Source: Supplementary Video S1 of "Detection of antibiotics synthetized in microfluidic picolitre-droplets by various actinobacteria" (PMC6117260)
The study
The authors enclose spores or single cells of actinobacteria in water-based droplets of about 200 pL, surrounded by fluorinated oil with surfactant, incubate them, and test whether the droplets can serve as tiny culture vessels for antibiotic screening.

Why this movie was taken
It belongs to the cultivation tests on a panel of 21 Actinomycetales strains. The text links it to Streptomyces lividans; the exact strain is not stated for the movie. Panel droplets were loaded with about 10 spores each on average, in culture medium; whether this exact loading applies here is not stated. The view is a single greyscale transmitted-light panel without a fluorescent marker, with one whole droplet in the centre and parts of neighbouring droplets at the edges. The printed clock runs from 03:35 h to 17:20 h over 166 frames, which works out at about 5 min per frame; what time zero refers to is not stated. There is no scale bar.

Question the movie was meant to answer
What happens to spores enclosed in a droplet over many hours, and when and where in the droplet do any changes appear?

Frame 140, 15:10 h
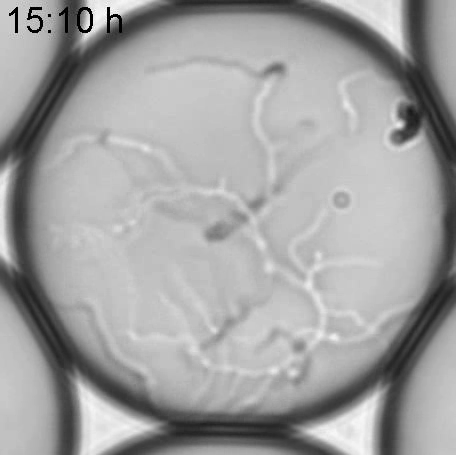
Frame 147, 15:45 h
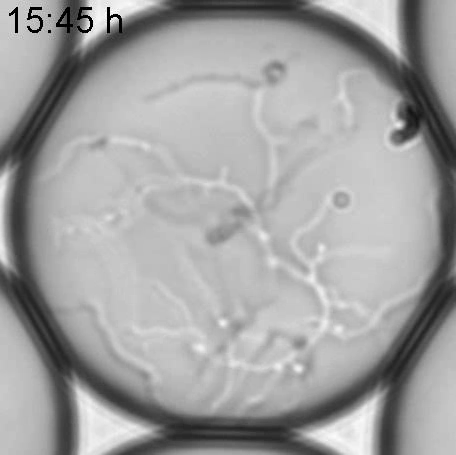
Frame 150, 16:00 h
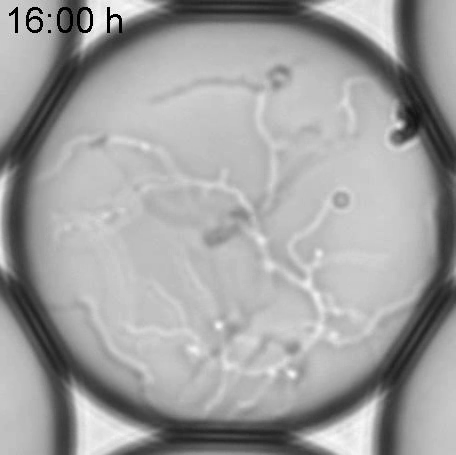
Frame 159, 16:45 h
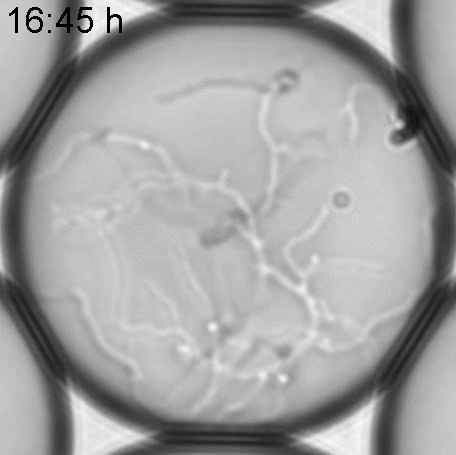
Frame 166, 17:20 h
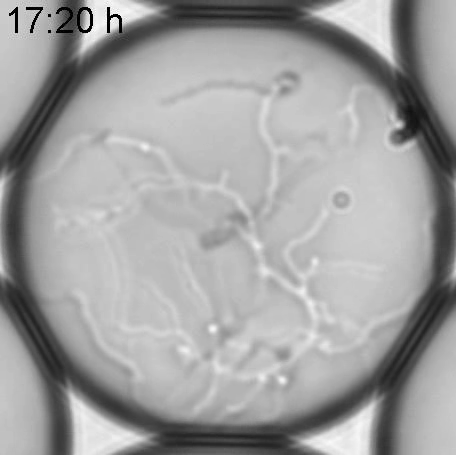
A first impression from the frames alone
Visible tip growth nearly stops while most of the droplet is still empty. Frames show: from 15:45 to 17:20 the network keeps almost the same shape, and recognisable tips gain little or no length. At the earlier leading-tip rate of about 13 µm/h (assuming a near-spherical 200 pL droplet) each should have gained about 20 µm. Known: filaments this thin and sparse occupy a small share of the volume, so simple nutrient exhaustion is not obvious. Inference: oxygen shortage in a packed array, accumulated products, light dose, contact with the film or a developmental pause could stop many tips at about the same time. Growth along the optical axis could be missed.

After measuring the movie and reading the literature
Visible colony stops growing in one sparse droplet
In the one droplet filmed, a near-exponentially growing Streptomyces colony slows within about half an hour and then its measurable tips gain almost no length for the last 1-2 hours, although the hyphae are estimated to fill under 1% of the droplet volume; the cause was not tested.

Limits first. This is one droplet and one mycelium; no second growth movie exists to repeat it, and oxygen, pH, viability, temperature and light dose were not measured. The stop is seen; its cause is untested.

A Streptomyces lividans germling grows for about 11 h at 0.30-0.36 per h, a rate close to that published for the species in perfused chambers. Growth then slows from about 15:10, and in-focus network length is flat at -0.003 +/- 0.006 per h from 15:30 to 17:20 at the default threshold; three other thresholds plateau as well. Of seven recognisable ends, six could be followed late and all six gain at most 0.15 px per frame from frame 152; the seventh is hidden by a static mark. Earlier speed was measured for two of them, 2.8 and 3.9 px per frame. Changed pixels after alignment fall from 2-19% to none. Brightness and focus do not change.

Some measurements pull the other way. One stub keeps a small positive slope, and faint material near it and a bump on the trunk become clearer until about frame 154. This may be growth or refocusing. I therefore claim a near-stop of measurable ends over about half an hour, not a simultaneous stop of every tip. The array also drifts fastest at 15:45-16:00, overlapping the stop, so a chip disturbance is not excluded.

The first reader rightly doubted simple nutrient exhaustion: estimated hyphae occupy 0.1-0.5% of the volume, though they cross the whole projection. Among its open candidates I favour oxygen, at about even odds. The estimated biomass needed 2-10 pmol O2 and the droplet holds about 0.05 pmol, so supply from outside was essential. These droplets sat in a glass chip, not in the paper's dynamic incubation, which the group says improved oxygenation and growth. Against this, the visible neighbours look empty, and S. lividans in droplets elsewhere nearly fills them by 24 h.

The source paper uses the movie only to show growth by 5 h and mentions no stop. Its aerated 4-day S. lividans droplet has material throughout; Figs 2 and 4 do not show this experiment. The nearest known work is the group's own on oxygen and pH in droplets. What remains new is a tip-level record of a stop in one static droplet, most likely an ordinary supply limit. Re-aerating the chip, and varying light and occupancy, would decide.

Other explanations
1. Chip or temperature disturbance, or light dose, about 18%. For: array drift rises from 0.2 px/frame (13:30) to 0.5 (14:45-15:15), peaks at 1.0-1.2 at 15:45-16:00, and falls to 0.14; this overlaps the stop and corrects my first draft, which called drift unrelated. Against: brightness and focus do not step, the peak comes just after the main slowing, and about 11 h of equal imaging preceded it. Temperature and dose not testable.
2. Acid or another product, about 12%. For: E. coli MG1655 stops at pH 5.5 and pH-active molecules cross between droplets. Against: low estimated biomass. No pH reading.
3. Developmental pause, about 8%. For: temporary arrests between growth phases in S. antibioticus on plates. Against: no death or lysis recognisable, but viability was not measured and the movie ends after 1.8 h.
4. Nutrient exhaustion, about 7%. Against: estimated 0.3-1.5 g/L biomass against roughly 10-20 g/L solids in the listed malt media; the movie's exact medium is not named. A scarce nutrient is possible.
5. Stop at the oil film, about 2%. Against: ends in mid-field also stop; earlier hyphae bent and kept growing.
6. Hidden growth along the optical axis explaining the whole stop, about 3%. It may hide some growth, but cannot easily freeze all aligned pixels.

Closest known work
Nearest opened, PMC6990587 (in part): same group; summarises their oxygen monitoring and oil flushing that improved droplet growth, and shows E. coli arrest by pH. Same: supply or pH limits picolitre cultures. Differs: E. coli populations, no hyphal tips.
PMC8166820 (in part): S. lividans 66 in droplets germinates at 4-8 h, proliferates until 24 h and almost fills droplets; no early stop, R2YE medium. This is against a general stop.
PMC6262040 (in part): S. lividans TK24 in perfused chambers, exponential at 0.22-0.38/h; batch plates stagnate after limitation. Same: our 0.30-0.36/h before the stop.
PMC1249576 (in part): temporary growth arrests in S. antibioticus on plates.
PMC10989842 (in part): hyphae in microwells stop after 60 h, wells almost full.
The oxygen paper behind dynamic droplet incubation was not found in searches and not read.
Left as new: only a tip-level record, in one droplet, of a fast stop at low biomass.

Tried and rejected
Repeated frames: rejected. Saturated skeleton count: same plateau at four thresholds. Focus or lamp change: static mark and brightness unchanged. Real shrinkage hiding about 90 px of missing B3 growth: alignment scale within about 1%. Translation-only alignment failed because the colony rotates. The B1 profile in a check ran into the static mark and was discarded. Withdrawn from my draft: 'every tip', 'no new branches', and 'array drift is unrelated'. Not claimed: shortening of the upper filament (tilt suffices); the 0.62/h spurt at 14-15 h (likely inflated as hyphae turn into focus). Searches found no published synchronous tip stop in droplets, which is weak evidence of absence.

